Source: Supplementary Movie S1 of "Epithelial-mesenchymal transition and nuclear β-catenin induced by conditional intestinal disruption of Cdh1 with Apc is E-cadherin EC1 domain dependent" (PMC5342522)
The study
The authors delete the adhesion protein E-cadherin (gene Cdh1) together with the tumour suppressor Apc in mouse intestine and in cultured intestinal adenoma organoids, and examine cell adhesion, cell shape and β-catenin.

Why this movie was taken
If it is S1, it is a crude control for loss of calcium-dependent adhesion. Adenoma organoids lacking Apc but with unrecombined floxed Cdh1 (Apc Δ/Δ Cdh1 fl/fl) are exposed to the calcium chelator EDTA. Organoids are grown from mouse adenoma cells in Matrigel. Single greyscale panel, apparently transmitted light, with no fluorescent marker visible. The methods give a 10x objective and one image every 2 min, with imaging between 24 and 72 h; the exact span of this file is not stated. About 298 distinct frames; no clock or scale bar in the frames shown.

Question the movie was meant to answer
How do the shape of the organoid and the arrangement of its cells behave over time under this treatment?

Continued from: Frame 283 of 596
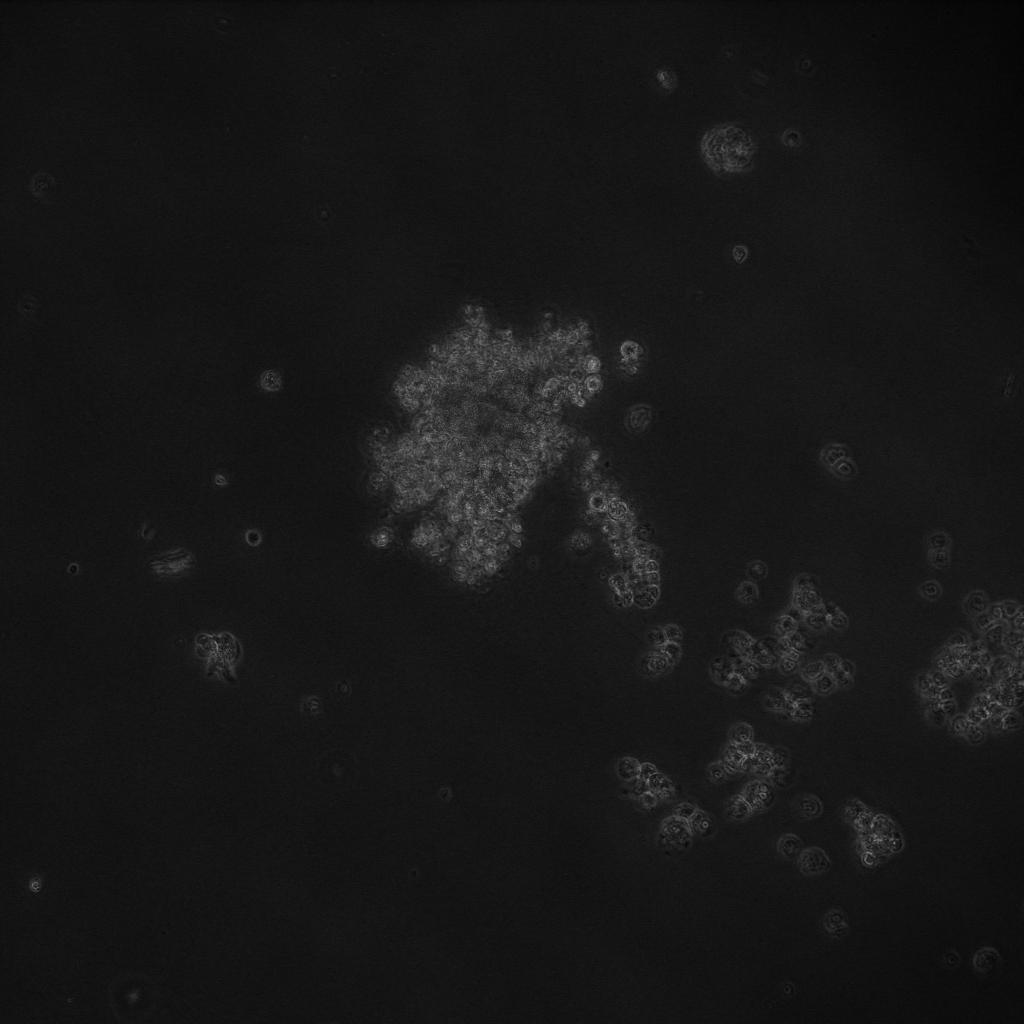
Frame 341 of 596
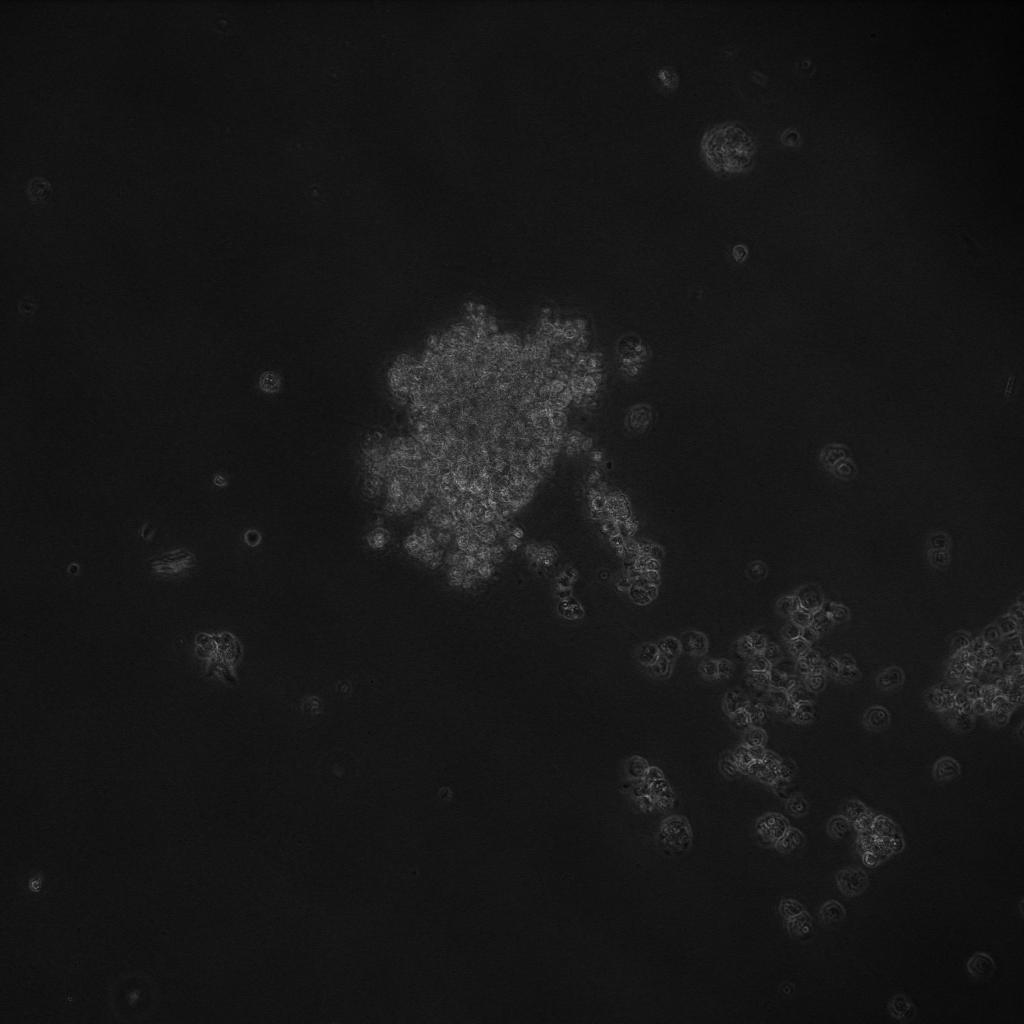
The detached cells briefly regroup, but their contacts still carry load without fixing a tissue shape. Over about two hours at the stated rate, a settled clump and the small group below the column first become joined by a string of cells. This bridge then shortens and breaks, most of its cells bunching back into the settled pile, whose islands end as one loose, branched network. Its cells stay rounded with gaps between them, so this looks like weak linkage or crowding rather than restored epithelium.

The C-shaped clump sheds its lower part as a unit, and single cells and small groups keep moving outward past fixed bodies, still favouring passive transport. The larger mass's ring fills in as its clumps close up, supporting my reading of a gap, not a lumen.

Late on, a short string of cells appears between the core's lower lobe and the column, probably shed from the lobe. The core otherwise holds its size, so its contacts outlast the margin's; calcium loss and cell death remain unseparated.

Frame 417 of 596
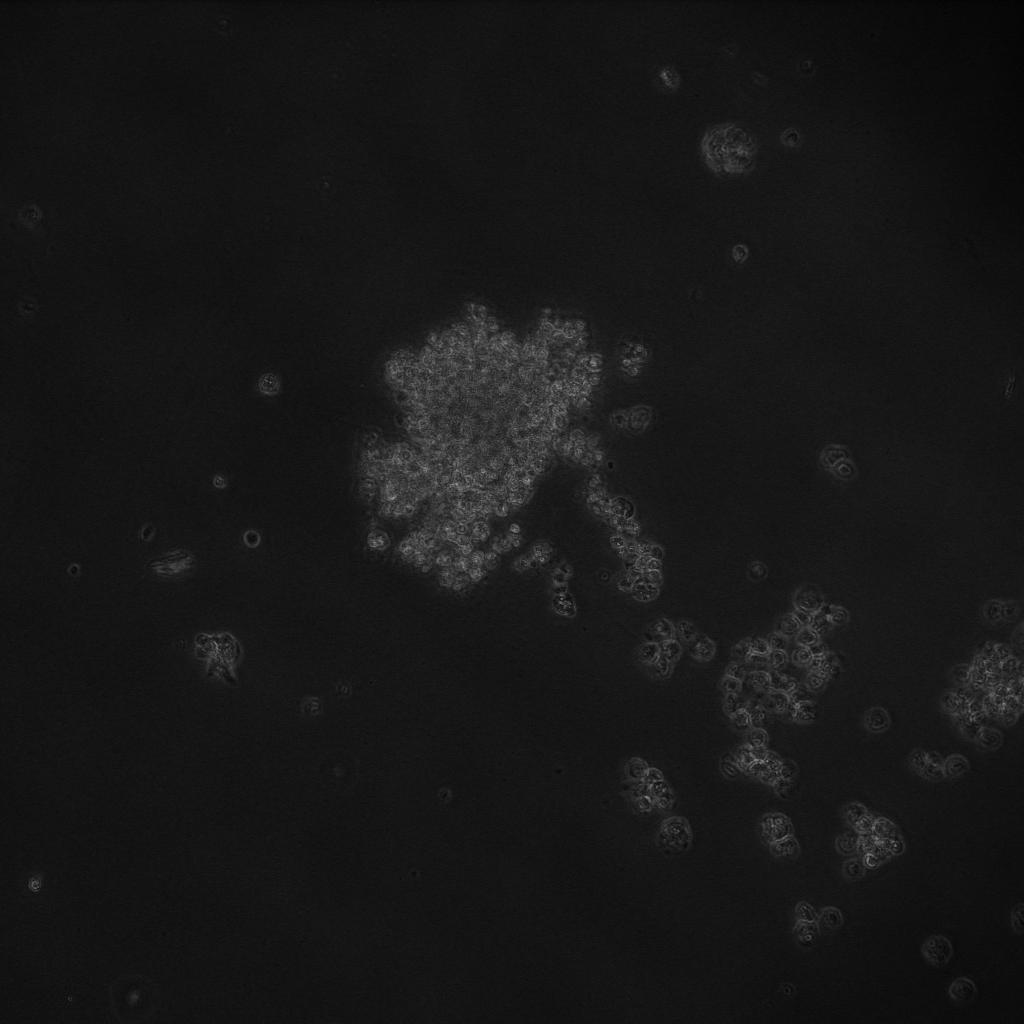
Detached cells keep moving between clumps, so their bonds hold small groups together but still do not fix a tissue shape. Over about two and a half hours at the stated rate, the settled network draws in a neighbouring pair, then loses a side limb around mid-interval. A small cluster, probably that limb, soon appears beside an isolated cell, moves past it and lodges against another. The network's cells end in a beaded ring around a gap; without flattened borders or a smooth inner wall, this is rearrangement rather than lumen formation. Single cells also lodge against the outlying clump that slid from the settled pile earlier, and one of them soon leaves again. A cell near the column's foot probably joins the group below.

The column's upper part thins, so its link to the core is weakening. The core keeps its overall size, but its lower lobe now resolves into distinct rounded cells with small gaps. Contacts there are probably loosening too, although focus could contribute. Outward drift past fixed bodies still favours passive transport, and calcium loss and cell death remain unseparated.

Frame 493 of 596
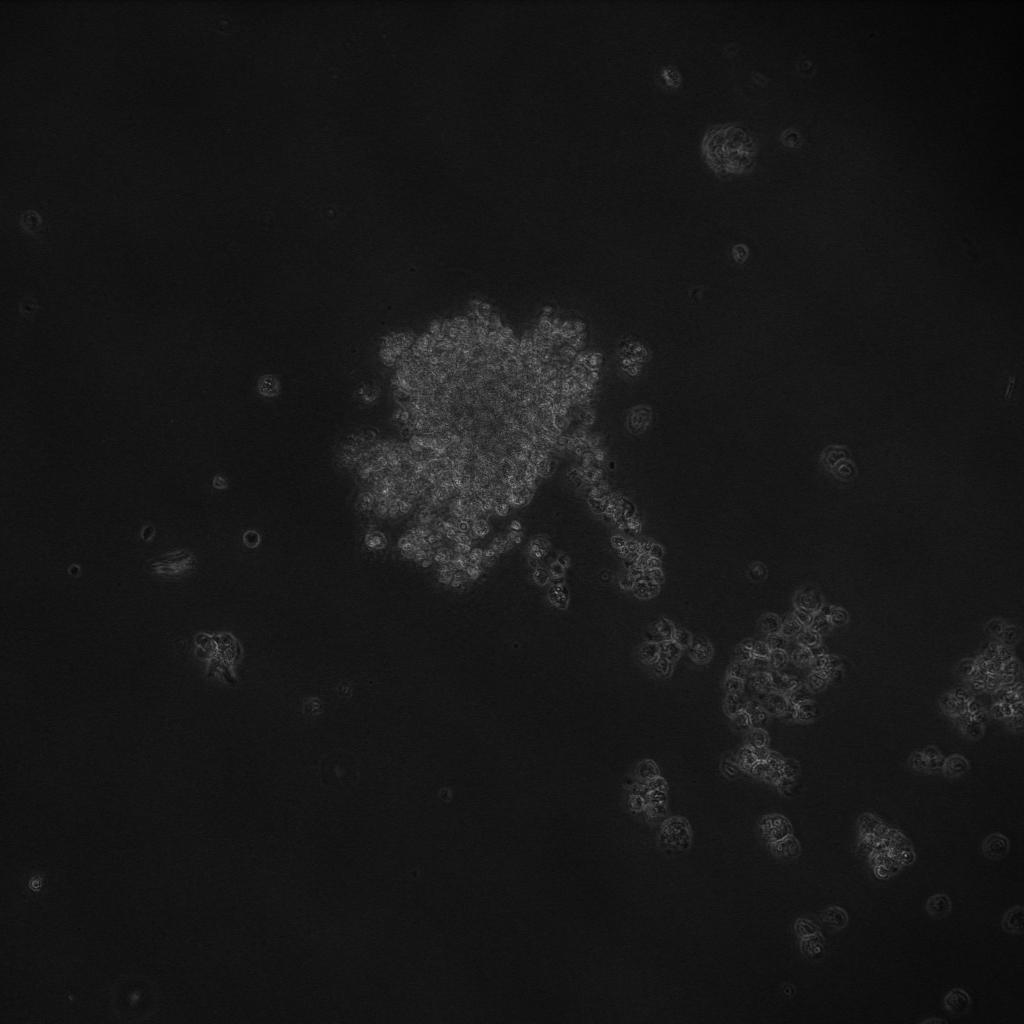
The core is loosening again along one flank: the lobe opposite the column spreads outward into a blurred fringe in the first half of the interval, the notch above it deepens, and a single rounded cell later sits free beside it. Cells there are probably slipping apart as their contacts weaken, though most of the core still coheres. Its lower-lobe cells look less distinct now, so focus probably explains part of the separation I noted there.

Early on, the pair beside the upper flank loses its blurred member. It drifts outward as a free cell toward the fixed bodies, slows and lodges on the settled network within about an hour at the stated rate, as a sinking cell would. The string by the lower lobe bunches into one sharper cluster, probably settling rather than re-forming epithelium.

The column and the small group below it hold, while the larger drifted mass becomes more lobed. Weak bonds persist, but calcium loss and cell death remain unseparated.

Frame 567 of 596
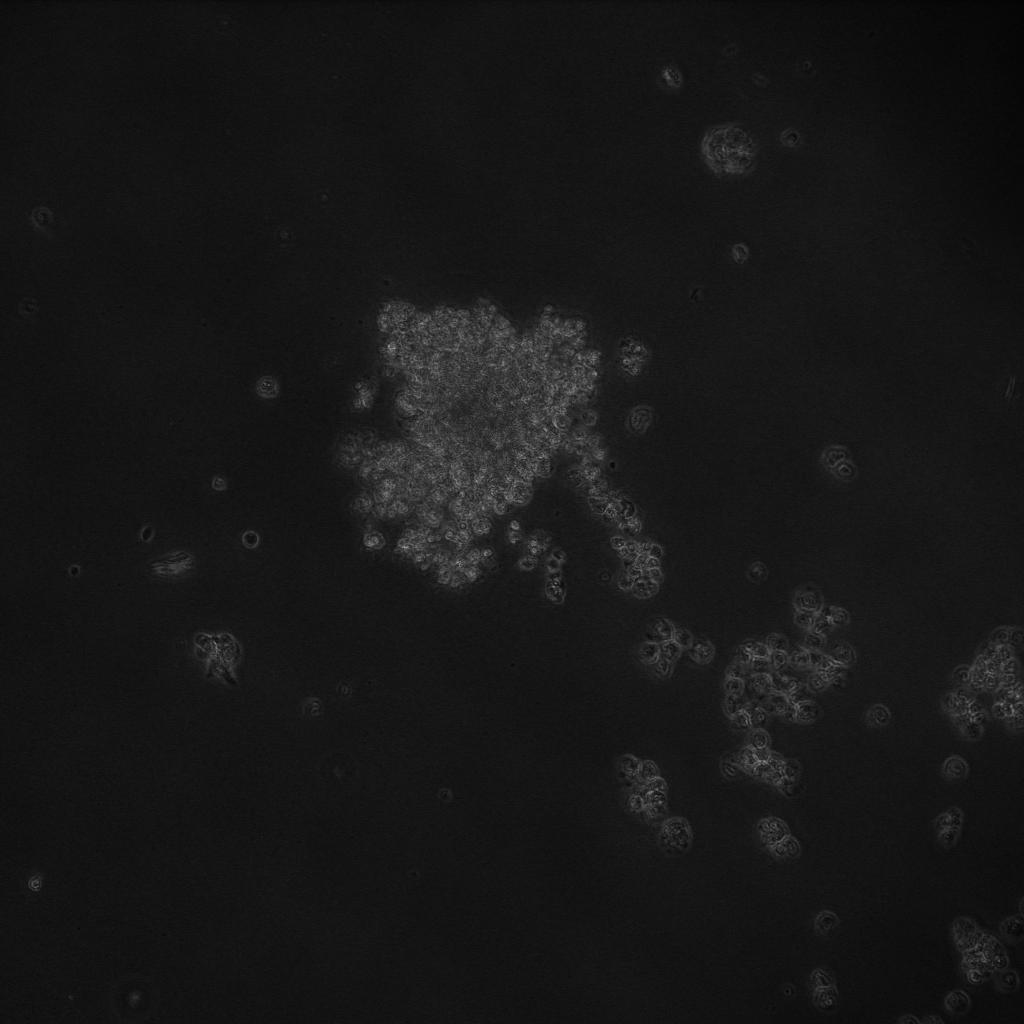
The tissue is still being taken apart at weak links while small groups stay whole. Over about two and a half hours at the stated rate, the outlying clump from the settled pile slides out several cell diameters, mostly within the first 45 minutes or so, then slows, staying linked apart from a single cell left behind. Farther out, a small cell group swings beneath its rounded neighbour like a hinge and finally separates, as expected if one contact bore the load until it failed.

A strip at the lower lobe breaks away, leaving the string beyond it scattered. A cell, probably from that string, drifts out and lodges on a settled clump within about 45 minutes, which again fits passive transport and catching.

The core's upper shoulder, above the deep notch, bulges into a knob of rounded cells, while its overall size holds. This probably reflects local loosening, though growth or focus could contribute. The column and the small group below it persist; calcium loss and cell death remain unseparated.

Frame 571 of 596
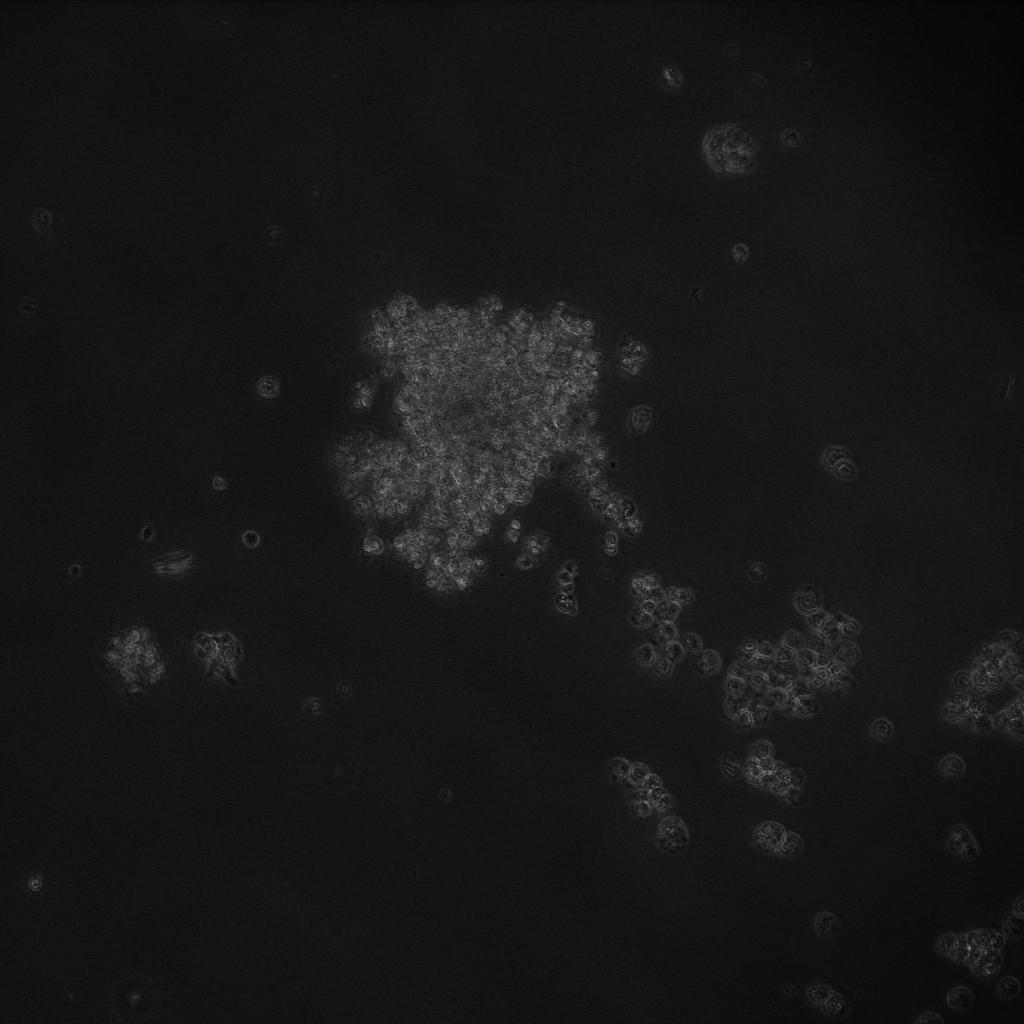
The column has now snapped near its foot, so the knot of cells at its lower end breaks away as a unit. It first loosens and shifts, then opens a clear gap, and finally lodges against the small group just outward, leaving one pair of cells by the column. This takes only about 8 minutes at the stated rate, and the cells stay rounded: fracture at a weak contact followed by passive catching, rather than crawling or renewed adhesion.

In the same minutes a chain by the lower lobe moves away from its neighbours, and several outlying clumps stretch or turn, while fixed bodies shift by only a small fraction of a cell diameter and drift back. A jolt or fluid movement may have tested many weak bonds together.

A compact cluster also appears, from one frame to the next, on the opposite side of the core. It probably came from outside the focal plane, though its source is unseen. The core's upper corner and side lobe bulge slightly, but its bulk holds. Calcium loss and cell death remain unseparated.

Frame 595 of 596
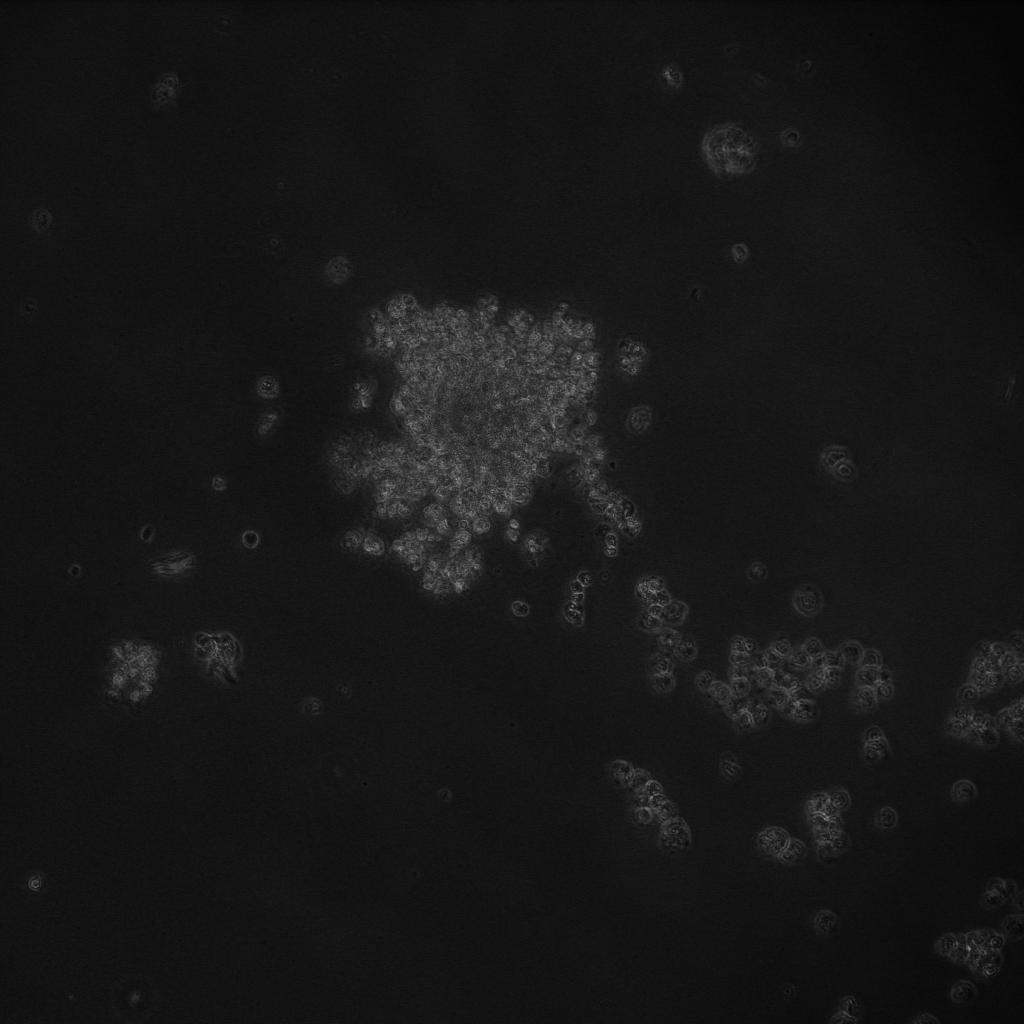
Small groups are still being remodelled by single weak contacts, here over about 48 minutes at the stated rate. The settled network breaks and relinks: one limb swings outward and down and stays joined, and a few cells slip from its lower edge as a unit and drift away. Cells bridging from the neighbouring clump part from it and lodge on the network. The former C-shaped clump turns upright and comes to rest against the two-lobed group. Borders stay rounded, so this is hinging and catching rather than renewed epithelium.

The core's side lobe loosens along the notch above the lower lobe, with a pair of cells at its edge, while its bulk holds. The compact cluster that appeared last time stays put and sharpens, which fits settling. A few new bodies appear near the core, source unseen.

Across the movie, early contraction gives way to uneven, incomplete disaggregation. That fits partial calcium loss weakening E-cadherin, but without a cadherin, viability or untreated comparison, cell death remains possible.

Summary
Intestinal adenoma cells lacking Apc normally stay together through E-cadherin, whose extracellular domains need calcium and which catenins link to contractile actin. Here that balance between adhesion and tension probably shifts towards separation. Every frame is distinct, so at one image per 2 min the movie spans about 20 h. The organoid starts as a clump of rounded cells without a visible lumen and contracts for roughly the first 1.5 h (frames 1 to about 45), losing about 40% of its projected area, fastest at the start. By about 2 h (frame 61) its margin loosens. Between about 2.5 and 5.4 h (frames 75–163) strips and clusters break from one side within minutes, many still linked internally, and move away past fixed bodies, which suggests sinking or flow rather than crawling. From then until about 20 h the core roughly keeps its overall size while its lobes loosen and small groups leave. Detached groups hinge, collide, relink and split, but stay beaded and never rebuild a smooth epithelium.

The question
The organoid first compacts, then becomes ragged and lobed as cells leave singly and in linked groups; a cohesive core remains. Cell arrangement changes from one packed mass to a core surrounded by shifting chains and clusters. Frames 1–45 show compaction, 61–163 the main fragmentation, and 213–595 the slow phase with a persistent core. The paper's other two films look different: they contain smooth hollow cysts that swell and shrink, and one also shows spread-out cells, so this file is very probably the EDTA one. The movie therefore answers the descriptive question clearly for this one organoid, but the causal question only partly. The pattern fits incomplete calcium-dependent loss of adhesion, yet the time of EDTA addition and the interval of this file are unconfirmed, and there is no matched untreated organoid, cadherin label or viability marker. Cell death or gel softening could contribute.

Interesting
1. Contraction precedes shedding. In intestinal epithelial monolayers, calcium depletion makes perijunctional actin contract into rings, thought to pull junctions apart [PMC1444913]; the same could load contacts here until weakened ones fail. The order is clear; the mechanism is a guess, since early contraction could also be ordinary compaction after plating. Test with blebbistatin, with EDTA added at a known time during imaging.

2. The core outlasts its margin, and detached groups stay linked internally. Desmosomes, which in tissues are mostly calcium-independent [PMC2905707], residual cadherin or poor chelator penetration could protect these contacts. Uneven failure is well supported; its cause is unknown. Image E-cadherin and desmoplakin live, vary EDTA dose, restore calcium, and stain for viability.

3. The contraction pulls gel-borne bodies inward by up to about one cell diameter, but only off the flank opposite the stalk and, less, beyond the pointed end. Most of that displacement remains to the end. The groups shed later mostly leave from the stalk side, where nothing was pulled, and travel the same way. Gel may therefore anchor one side and leave the other free to fall. Laminin forms its lattice only with calcium [PMC9852560], so EDTA might also soften Matrigel locally. I am fairly confident that transport is passive, less so about anchoring or softening. Track fluorescent beads in the gel, with and without EDTA, and tilt the dish.

